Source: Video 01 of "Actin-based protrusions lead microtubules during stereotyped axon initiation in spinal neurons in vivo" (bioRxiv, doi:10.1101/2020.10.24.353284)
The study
The authors sparsely label cells in the spinal cord of living zebrafish embryos and film them by time-lapse confocal microscopy from about 16 hours post fertilisation, to study how newly born neurons form an axon inside the polarised neuroepithelium.

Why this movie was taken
It is part of the basic description of early neuronal differentiation, with no drug or mutation mentioned. One neuron carries a fluorescent membrane marker (shown in grey), which outlines the cell; the exact marker is not stated for this movie (the methods list EGFP-CAAX and mKate-CAAX, from injected mRNA). Single panel, dorsal view, maximum projection of confocal z-stacks. Surrounding cells were sometimes edited out of the paper's images. Overlaid symbols: open arrows, protrusions along the basal surface; arrowhead, apical attachment; closed arrow, axon. The printed clock runs from 0 to 1350 min over 91 frames, so about 15 min per frame. Scale bar 10 µm.

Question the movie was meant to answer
How does the shape of a differentiating spinal neuron change over time, and what happens to its processes?

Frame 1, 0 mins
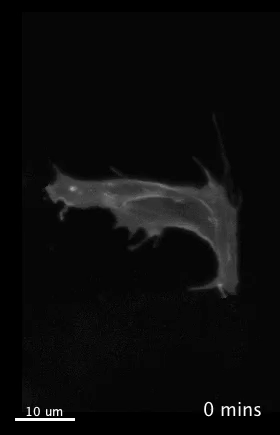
The zebrafish spinal cord at this stage is a polarised neuroepithelium: cells stretch from the apical surface at the midline to the basal surface at the lateral edge of the cord. Apical junctions hold neighbours together, and the basal side lies against the basal lamina. A newborn neuron inherits this architecture and must eventually release its apical attachment, move its cell body to its final place and form one axon. The movie follows the order of these steps in an unperturbed cell, using a membrane marker that reveals even fine filopodia.

The cell is still elongated, spanning about 30 µm. Its straight, flattened end, spread for nearly 20 µm, is probably the basal side, and the opposite, ragged end probably the apical side, although no arrows yet confirm this. The basal end already explores along the cord's long axis, with fine filopodia, one over 10 µm long, at one corner and shorter ones at the other. Short protrusions also leave the cell body and the presumed apical end, so activity is not yet confined to one site. No process is identifiable as an axon. A curved internal membrane line divides the body into two compartments, perhaps a fold or an overlapping second labelled cell, such as a sister; one projection cannot decide.

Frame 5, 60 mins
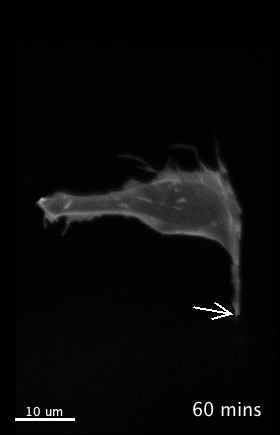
The neuron is moving its bulk toward the basal surface while turning one side of its spread basal foot into a slender protrusion along that surface. The open arrows support the earlier guess about which end is basal. The marked arm pushes out a few micrometres in the first 15 minutes, then its tip roughly holds position. It thins sharply only by 60 min, from about 3 µm wide to about 1 µm, as the cell body broadens at its base and leaves a narrower apical process behind. The nucleus has probably moved basally too, though this marker does not label it directly.

The other basal corner makes only filopodia, which shrink and re-form, beside a ruffled edge. Filopodia on the cell-body flank facing the arm are gone by 60 min, but the apical end keeps some, so activity is only partly focused basally. The internal line has faded and no second cell has separated, favouring a fold or the nuclear outline. Nothing yet marks this arm as the axon.

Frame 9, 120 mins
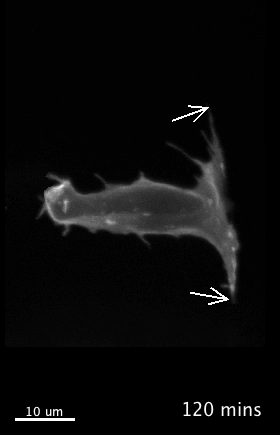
The neuron now has two opposed arms along the basal surface, making it T-shaped. The second arm grows from the corner that earlier made only filopodia: a single thin filopodium at 75 min, faint and shorter at 90, extended again by 105, then thickened at its base with side filopodia by 120. Actin filopodia probably probe first, with cytoplasm and perhaps microtubules filling in behind. The older arm gains no clear length; it broadens and forks at its tip at 90 min, then tapers again, so neither arm has committed as an axon. In other zebrafish spinal neurons, paired basal protrusions carry Delta to distant cells and help space differentiation; this movie does not test that.

The basal shift of the cell body was not one-way: by 120 min its bulk extends back apically and the narrow apical process has widened. The dark oval inside, probably the nucleus excluding the membrane marker, is also longer. The apical end stays in place, broad and filopodial, probably still attached.

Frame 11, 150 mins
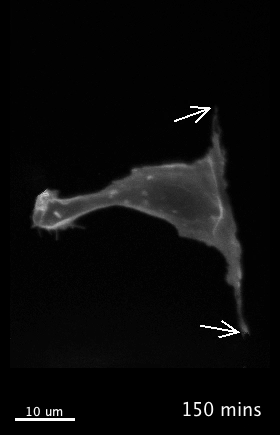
The neuron shifts its cell body basally again, this time drawing out a clear apical process. The dark oval, probably the nucleus, already lies more basally at 135 min. By 150 min it is shorter and close to the basal foot, while the apical half of the cell narrows from about 5-7 µm to 3-4 µm. Actomyosin or microtubule motors probably drive this, though passive crowding by neighbours could contribute. Bright puncta, perhaps endosomes or Golgi membranes, lie mainly apical to the oval. The apical end stays broad and filopodial and the cell does not shorten, consistent with continued attachment.

Meanwhile the older basal arm lengthens by several micrometres, mostly after 135 min, as a thin process ahead of a wider base. The newer arm reaches out a fine tip at 135 min but makes little lasting gain, and loses its side filopodia. Long filopodia on the cell-body flanks also disappear by 150 min, so protrusion is now focused at the arm tips and apical end. The arms' inequality may be temporary and does not yet identify an axon.

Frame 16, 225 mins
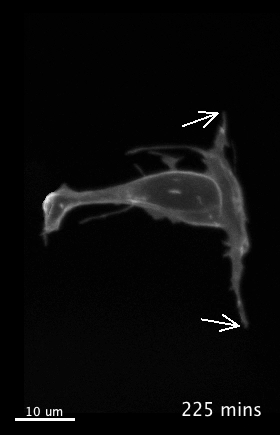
The neuron is testing and discarding protrusions while keeping its apical-basal span. Between 165 and 180 min the newer basal arm shoots out a thin extension of about 10 µm, then loses nearly all of it by 195 min. Such a rapid reversal suggests an actin-based probe that was never stabilised, probably by lack of adhesion or microtubule entry. The older arm keeps a roughly constant reach, so neither arm behaves like a growing axon.

The cell body meanwhile becomes a smooth ovoid, set off from the basal foot by a sharp curved membrane; this favours a fold where the rounded body meets the flatter foot. Flank membrane forms perforated sheets at 195 min, and by 225 min fine threads about 10 µm or longer run apically, either new filopodia or remnants of withdrawn sheet. Protrusion is therefore not confined to arm tips and apical end, as I suggested earlier.

The apical process pinches to about 1 µm at 165 min, then rewidens; its end holds position, so attachment probably persists.

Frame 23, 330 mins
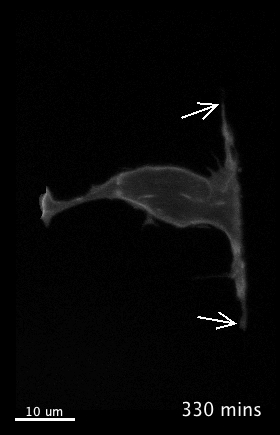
The neuron abruptly reduces its apical process to a slim tether between 270 and 285 min. The process stays about 2.5-3.6 µm wide through 270 min, is under 2 µm by 285, turns ragged at 300 and reaches only about 1 µm at its narrowest at 330. The apical end shrinks in the same step, from roughly 8-10 to 5-6 µm, and loses its filopodia, yet the cell keeps its span of about 35 µm, so the end is probably still attached. Local actomyosin constriction could be preparing detachment, but the reversed pinch at 165 min urges caution.

The cell's bulk shifts about 3 µm basally as the thinning begins, so cytoplasm leaving the process may start it. By 330 min the bulk has drifted partly back apically while the tether stays thin, so that shift alone does not maintain it. The curved line travels with the dark oval, so it now looks more like the nuclear outline than the fold I favoured.

The basal arms thicken and sprout side filopodia. The older arm gains about 3 µm at 285 min and the other sends out a thin extension at 300, both largely withdrawn by 315. Neither arm shows sustained, axon-like growth.

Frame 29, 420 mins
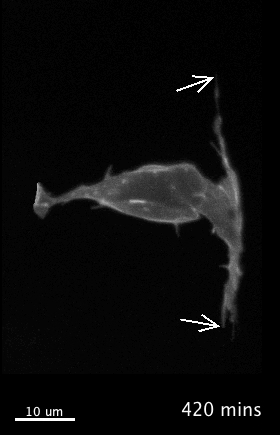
The neuron is rounding its cell body off from the basal foot while keeping both ends anchored. At 330 min one flank ran smoothly into the foot; by 405-420 min both flanks indent there, leaving a neck about 6-7 µm wide. Cortical tension around a nucleus-filled body could produce this. The curved line now meets the outer outline at these indentations, so a step between body and foot again seems possible alongside the nuclear outline.

The pinched apical process has not led to release: its endfoot stays in place, about 6 µm across and with a bright edge, so the narrow tether is probably stable.

One basal arm extends about 6 µm by 345 min, loses it by 360, then slowly regains part while its shaft slims. The opposite arm stays broader with a repeatedly splitting tip and ends only slightly longer. Long flank threads seen at 345-375 min shrink to short spikes. Neither arm yet shows sustained axonal growth.

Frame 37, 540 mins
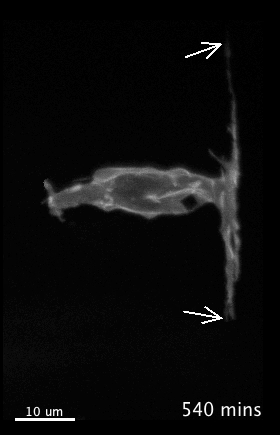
The neuron remodels its basal arms without choosing an axon, while its apical end changes form but stays extended. One arm withdraws about 8 µm between 435 and 465 min, its tip collapsing into a splayed, filopodial fan. It is still short and forked at 495 min, then shoots out as a thin process to about 22 µm by 525-540, its longest so far; renewed adhesion or microtubule entry might let it persist. The opposite arm roughly holds its length, its tip repeatedly splitting.

The probable nucleus moves basally by 465-480 min, drawing out a slim apical process, then returns apically by 525-540, leaving the neck at the foot only about 4 µm wide. This reversible shift explains why apical narrowing has not predicted release. A gap opens beside the neck, perhaps where membrane bridges around a neighbour's process.

The apical endfoot loses its smooth bright edge by 525 min and regains filopodia, while the cell shortens from about 37 µm at 495 to 33 at 525-540. A similar dip to about 32 µm at 450 min recovered within 15-30 min, so span alone fluctuates with cell shape or tissue movement, and this shortening is not evidence of release.

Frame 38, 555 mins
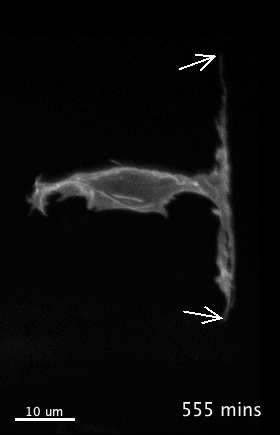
The neuron is trimming flank membrane beside its nucleus-filled body, so the body now hangs between its two ends on slimmer links. The gap beside the basal neck has become an open bay with a ragged, spiked edge, and the neck narrows from about 4 to 2 µm. This suggests the thin membrane bridging the gap broke or withdrew. A second bay opens on the same flank of the apical process, thinning it to 1.5-2 µm near the endfoot. Such curved edges between fixed points fit cortical tension, though neighbours bulging into the cell could also shape them. The probable nucleus sits only slightly more apically.

The cell has regained about 2 µm of span and its apical end keeps a filopodial endfoot, another reversible length change that gives no sign of detachment.

The long basal arm loses about 2-3 µm but mostly persists, unlike its earlier rapid collapses. The opposite arm holds its reach, its tip tapering. Neither shows axon-like growth.

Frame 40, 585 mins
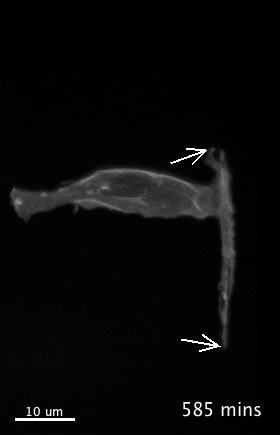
The neuron has now withdrawn the long basal arm and extended the opposite one, reversing which dominates. The long arm shrinks from about 22 to 17 µm by 570 min, then to a forked stub of about 8 µm by 585; one prong is probably the side spur that appeared at its base at 570. My suggestion that this arm was persisting was therefore wrong. The opposite arm slims and gains about 6 µm by 570, with a bright, swollen tip, then gives back about 2 µm. The arms may compete for membrane or cytoskeletal components, but one exchange cannot show this, and axon identity remains open.

The cell body refills the bays, the apical one by 570 min and the basal one by 585, widening the basal neck to about 5 µm. Flank trimming was thus reversible. The cell also spans about 3 µm more than at 555 min, and its apical endfoot loses its filopodia and broadens, consistent with retained attachment, although the endfoot's straight edge could reflect image editing.

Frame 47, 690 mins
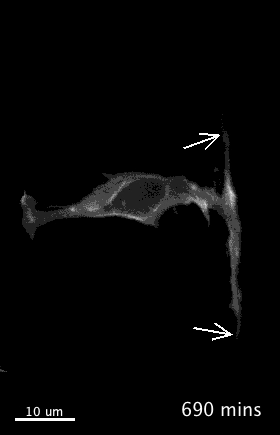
The neuron re-establishes the arm it had just withdrawn while keeping the other, so it has two opposed basal arms again. The stub gains only slightly by 615 min, reaches about 15 µm by 630 and peaks near 17-19 µm at 645, mostly as a thin tip. It then shortens to about 14 µm and ends at 10-13 µm with a very faint end; faint membrane is cut from the display from 600 min, so thin tips may reach further. The opposite arm stays near 21-25 µm, so regrowth here did not require its loss, which weakens the competition idea. No axon is evident.

The basal flank of the cell body indents and refills repeatedly. A shallow bay at 645 min fills by 660-675, when bright puncta, perhaps endosomes or Golgi, lie between the probable nucleus and the foot. By 690 min a deep bay cuts into that region, leaving a spike. Membrane retraction or a neighbour's bulging could explain it; the oval barely moves.

The oval is now clearly separate from the curved line near the foot, so I was wrong to read that line as the nuclear outline; a step between body and foot fits better.

The apical process fluctuates, ending at about 1.5-2 µm, but its flared endfoot persists, consistent with attachment.

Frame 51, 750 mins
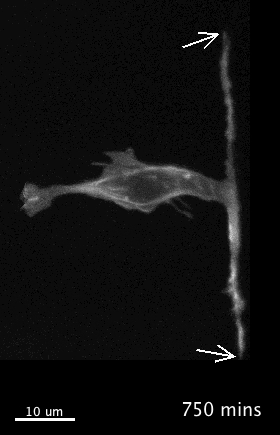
The neuron is now extending both basal arms at once, making a broad, nearly symmetrical T about 54 µm across. The recently withdrawn arm grows from roughly 10-13 µm to about 18 µm by 705 min, 22 by 720 and 26 by 735, then stalls. A faint, thin thread leads, and by 735 min a continuous, beaded shaft follows along the same line, probably actin-led advance with membrane and perhaps microtubules filling in; the brighter display at 750 min exaggerates this thickening. The opposite arm first shortens slightly with a blunt, split tip, then tapers and reaches at least 27 µm, ending near the image boundary. Joint growth further weakens the competition idea, and neither arm stands out as an axon.

The cell body keeps its basal bay throughout; at 750 min it looks shallower and is lined by fine filopodia, though dim membrane hidden until 735 min makes the change in depth uncertain. A spiked sheet spreads on the opposite flank. The apical endfoot becomes more compact but the cell keeps its span, so attachment probably persists.

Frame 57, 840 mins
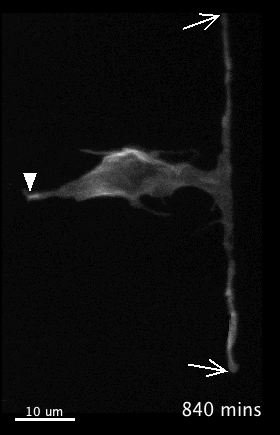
The neuron is reducing its apical contact to a small point while its basal T reaches at least 65 µm. The endfoot narrows steadily from about 6 µm to 3 µm by 795-825 min, then to roughly 1-1.5 µm with a bright tip at 840. Apical-basal span falls only about 2 µm, and the arrowhead marks this tip as the attachment. In chick neural tube, prospective neurons constrict the endfoot before losing their apical junctions (PMC5945229); that is plausible here, but release is not shown.

The cell body broadens apically, shortening the slim process, so basal nuclear movement does not explain the endfoot's narrowing.

The arms' growth is not a simple exchange. One sends a faint tip to at least 31 µm at 780 and partly withdraws by 795. It then re-extends to about 29 µm by 810 while the other also grows, from 25 µm at 780 through 31 at 795 to at least 36 µm by 810-825, before retracting to 31 with a blunt tip. Several tips meet the edge of the imaged field, so these are minimum lengths. Both arms become slimmer and smoother, but neither is clearly an axon.

The basal bay stays open, wide at 765 and again at 825-840, narrower between. Fine threads span it at 765 and 825 but no longer bridge it at 840, probably through retraction or breakage.

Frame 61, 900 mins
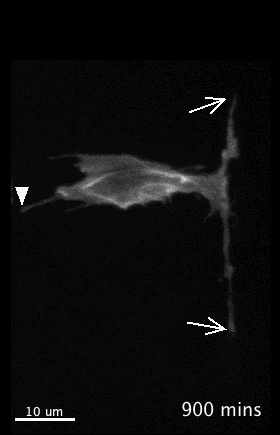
The neuron withdraws both basal arms while keeping its full apical-basal span, so even arms tens of micrometres long remain provisional. One arm first probes further, its faint tip reaching at least 40 µm by 855 min, at the edge of the imaged field. It then loses 10-15 µm by 870 and holds near 25 µm. The other keeps at least about 24 µm until 870, drops to 15 by 885 and ends near 14, with swellings along its shaft. Its membrane probably gathers there as it shortens. The two collapses are staggered, which suggests local loss of adhesion or microtubule support.

By 900 min the slim apical process has become a submicrometre thread about 6 µm long. It ends in a bright knot where it meets the cell body, and its tip is no longer bright. This could be a last tether before release, but its tip still lies about 36 µm from the foot.

Filopodia sprout along both flanks by 885 while the basal bay is still open and the neck only about 2 µm wide. By 900 the bay has refilled, the neck widens to about 3 µm and one flank spreads a ragged sheet apically. The probable nucleus barely moves.

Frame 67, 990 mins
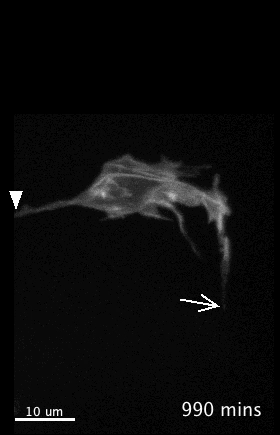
The neuron is dismantling its basal T from one side while new protrusions appear at the cell body. One arm shortens steadily from about 14 to 7 µm by 945 min, its tip blunt and swollen, and leaves a spike of about 4 µm by 975. The opposite arm fluctuates around 23-27 µm until 975, then drops to about 17 µm with a bright shaft and faint tip. Slow withdrawal beside abrupt collapse suggests each arm loses adhesion or microtubule support independently.

Where body meets neck, fine filopodia at 960 become curved threads at 975, and a single process about 11 µm long by 990, directed like the surviving arm. A bright punctum lies near its base, perhaps membrane traffic. It could be an axon precursor, but so far only another probe.

The apical thread has not released: it lengthens to about 10 µm and thickens, with total span nearly unchanged, so my "last tether" reading was premature.

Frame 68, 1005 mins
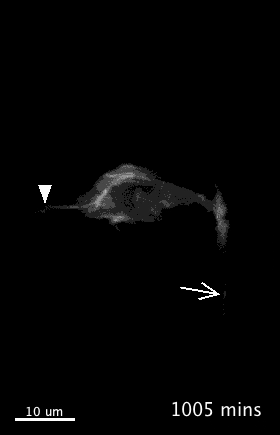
The neuron shows no demonstrable apical release in these 15 minutes, because membrane below a brightness cutoff is missing from this frame. The arrowhead marks a point about 5 µm closer to the cell body, with only faint specks beyond it. The outer apical thread was already dim, and once the overall drop in brightness is allowed for it lies close to the cutoff, so its loss from view could be a display effect as easily as a tip pulled inward by process contraction. Attachment therefore stays unresolved rather than lost.

The 11 µm process at the neck has left no trace. Its base was about as bright as neck membrane that still shows, so it was probably withdrawn, another probe rather than an axon precursor. The surviving basal arm keeps a bright stretch near the foot and isolated specks near its former tip, so its apparent gap does not show retraction. The probable nucleus barely moves.

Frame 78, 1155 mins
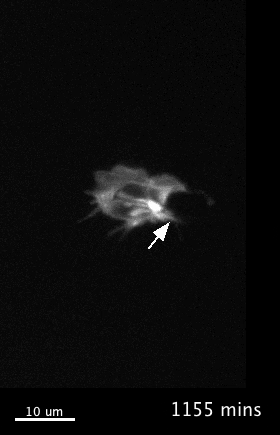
The neuron releases its apical attachment, collapses its basal T, and begins a short process marked as the axon at the cell body's basal end. The apical thread still extends about 12 µm from the body at 1035-1050 min; by 1065 only a tapered stub remains, about 3 µm long by 1080. Release and withdrawal therefore fall between 1050 and 1065, probably through junction loss and actomyosin contraction, and no shed tip is visible. A thin process reaches back about 8 µm at 1125, shortens by 1140 and is gone by 1155, a probe rather than stable reattachment.

The last basal arm shrinks from about 15 to under 10 µm between 1020 and 1050 and the foot is ragged by 1065. Most zebrafish spinal neurons likewise retract their basal arms before the apical process (PMC6584357). The axon is first marked at 1095 as a blunt corner and is a distinct process of about 7 µm at 1110, beside a thin, beaded strand, probably a foot remnant, so it does not simply extend a surviving arm. It broadens, then is only a nub by 1140-1155, with an intense spot at its base, perhaps concentrated membrane or an axon turning along the viewing axis. Filopodia now ring the apical side of the body.

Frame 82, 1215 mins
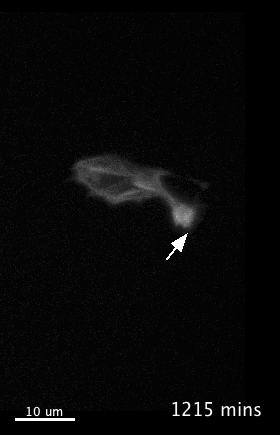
The neuron now commits its growth to one site: the short axon at the basal end of the cell body becomes a distinct shaft with a swollen, growth-cone-like tip. At 1170 min it is still a broad, filopodial bulge, and the intense basal spot is gone; by 1185 bright membrane marks its leading end. The tip then advances about 4 µm by 1200 but only about 1-2 µm more by 1215, when the shaft has slimmed to about 2 µm behind a swollen tip. The earlier spot may have been membrane gathered for this outgrowth or folds overlapping in projection. Actin probably leads this first outgrowth: in a comparable zebrafish spinal neuron labelled for growing microtubule ends, few enter the young axon until it elongates. Neither is labelled here.

The neuron extends another apical process, about 8 µm long with a bulbous end, at 1185 and loses it by 1200, so apical probing outlasts detachment. Most body filopodia disappear as the axon forms, leaving a smoother, elongated body; other zebrafish spinal neurons also pass through a filopodia-rich stage that quietens before the axon forms (PMC6584357). The thin foot remnant persists separately, reinforcing that the axon is a new outgrowth.

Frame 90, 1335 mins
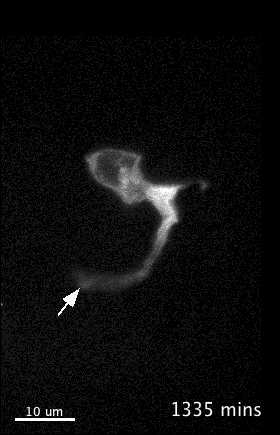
The axon has now switched from tentative outgrowth to sustained, steered growth, and this is the first process to keep what it gains. Its spread tip pauses at about 8 µm until 1230 min. It then turns sharply, and the axon reaches about 12 µm by 1260, 16 by 1290 and 26 by 1335. The first elbow stays near the foot, so extension occurs mainly at the tip while the shaft remains anchored, perhaps consolidated by microtubules entering it.

The tip advances little between 1290 and 1305 min but sends out a faint filopodium, about 5 µm long, toward the apical, midline side. By 1320 the axon has swung in that direction and then advances fastest, several micrometres per frame, so the filopodium probably foreshadowed the turn. In other spinal cords, floor-plate cues such as netrin attract commissural axons ventrally and medially. That identity is only probable here, since crossing is not shown; the faint, blurred tip may lie deeper.

The cell body becomes rounder and mostly smooth. Internal membranes, perhaps Golgi or endosomes, end up near the axon side, where they could supply growth. The foot remnant persists as a knobbed strand, now rooted on the widened base from which the axon also leaves, so a shared origin in basal-foot membrane remains possible.

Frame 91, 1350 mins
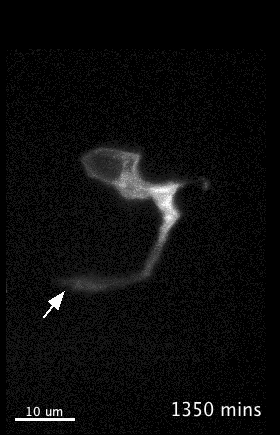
The axon keeps advancing toward the midline side: its faint leading end gains about 3 µm, close to its recent pace, and now lies more apical than the cell body. Both elbows stay nearly in place, so growth again occurs mainly at the tip. The shaft between them looks slimmer and straighter, and the second elbow sharper, as if the axon were under tension between adhesive points. Behind the tapered leading end, membrane spreads into an elongated swelling, probably the growth cone, while the segment trailing it narrows as it consolidates. Midline crossing is still not shown, so commissural identity remains probable.

The cell body stretches slightly apically, with the probable nucleus there and internal membranes gathered on the axon side. The knobbed foot remnant persists. Over the movie, this neuron discarded its basal arms and apical process before growing a lasting axon from a new basal site; the order does not prove that detachment triggers it.

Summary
A newborn spinal neuron starts within a polarised neuroepithelium, anchored at its apical and basal ends, and must lose this shape before becoming a neuron with an axon. This cell began elongated, with a spread basal foot and filopodia (0 min). It built two opposed arms along the basal surface by 120 min, making a T, then repeatedly extended and withdrew them until about 1050 min; they spanned about 54 µm at 750 min and at least 65 µm at 810-825. Such reversals suggest actin-led probing without lasting adhesion; similar arms contain dynamic microtubules and need laminin to reach full length (PMC6584357). The probable nucleus meanwhile shifted both ways. The apical process thinned abruptly to a tether by 285 min, its endfoot narrowed to about 1-1.5 µm by 840, and the remaining thread persisted until 1050. By 1065 min it had withdrawn to a stub and the T had collapsed. The axon, marked from 1095 min, was a distinct process at 1110, shrank to a nub, acquired a growth-cone-like tip by 1185-1215, and then grew, turning twice, to about 30 µm by 1350 min, heading toward the midline side.

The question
The neuron passes from elongated cell to T shape, loses its basal arms and apical process, then becomes a rounded cell body with one axon. The movie answers the question clearly for this cell's sequence: 0 min shows the elongated cell, 330 and 690 min the T, 990 min its one-sided dismantling, 1050-1065 min apical withdrawal, 1110 min the marked axon, and 1350 min its extended, turned form. The same T stage was reported in other zebrafish spinal neurons, where basal arms retracted before the apical process in 19 of 24 cells (PMC6584357). The causes are answered only partly. Faint or cut-off membrane, projection, the field edge and 15-min sampling blur arm lengths, exact detachment and whether the axon inherits any basal-foot membrane. One cell cannot show whether detachment triggers axon growth.

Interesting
1. The axon emerges beside a persisting, knobbed foot remnant, so a cue near the old basal attachment may set its site, without an arm being converted. I am moderately sure they start separately (1110-1125 min), but the remnant later roots on the axon's widened base, so inherited foot membrane cannot be excluded. Imaging actin and a polarity marker in 3D, then ablating the foot or removing laminin locally, would test this.

2. The basal arms collapse at different times, yet both extend together at 705-735 and 795-810 min, and the T lasts about 15 h, against a mean of 6.8 h for basal arms in other cells (PMC6584357). The dynamics are clear; local stability outweighing competition for shared material is a guess. Cutting one arm by laser and measuring the other, across many cells, would test it. As such arms carry Delta (PMC6584357), Notch reporters in neighbours could show whether a longer-lived T signals longer.

3. The neuron sends processes back apically after withdrawal (1125 and 1185 min), each soon lost. Residual apical polarity or attraction to the midline could explain them. I am sure they occur but unsure of their function. Labelling Par3 or N-cadherin, and perturbing them after detachment, would help distinguish these explanations.

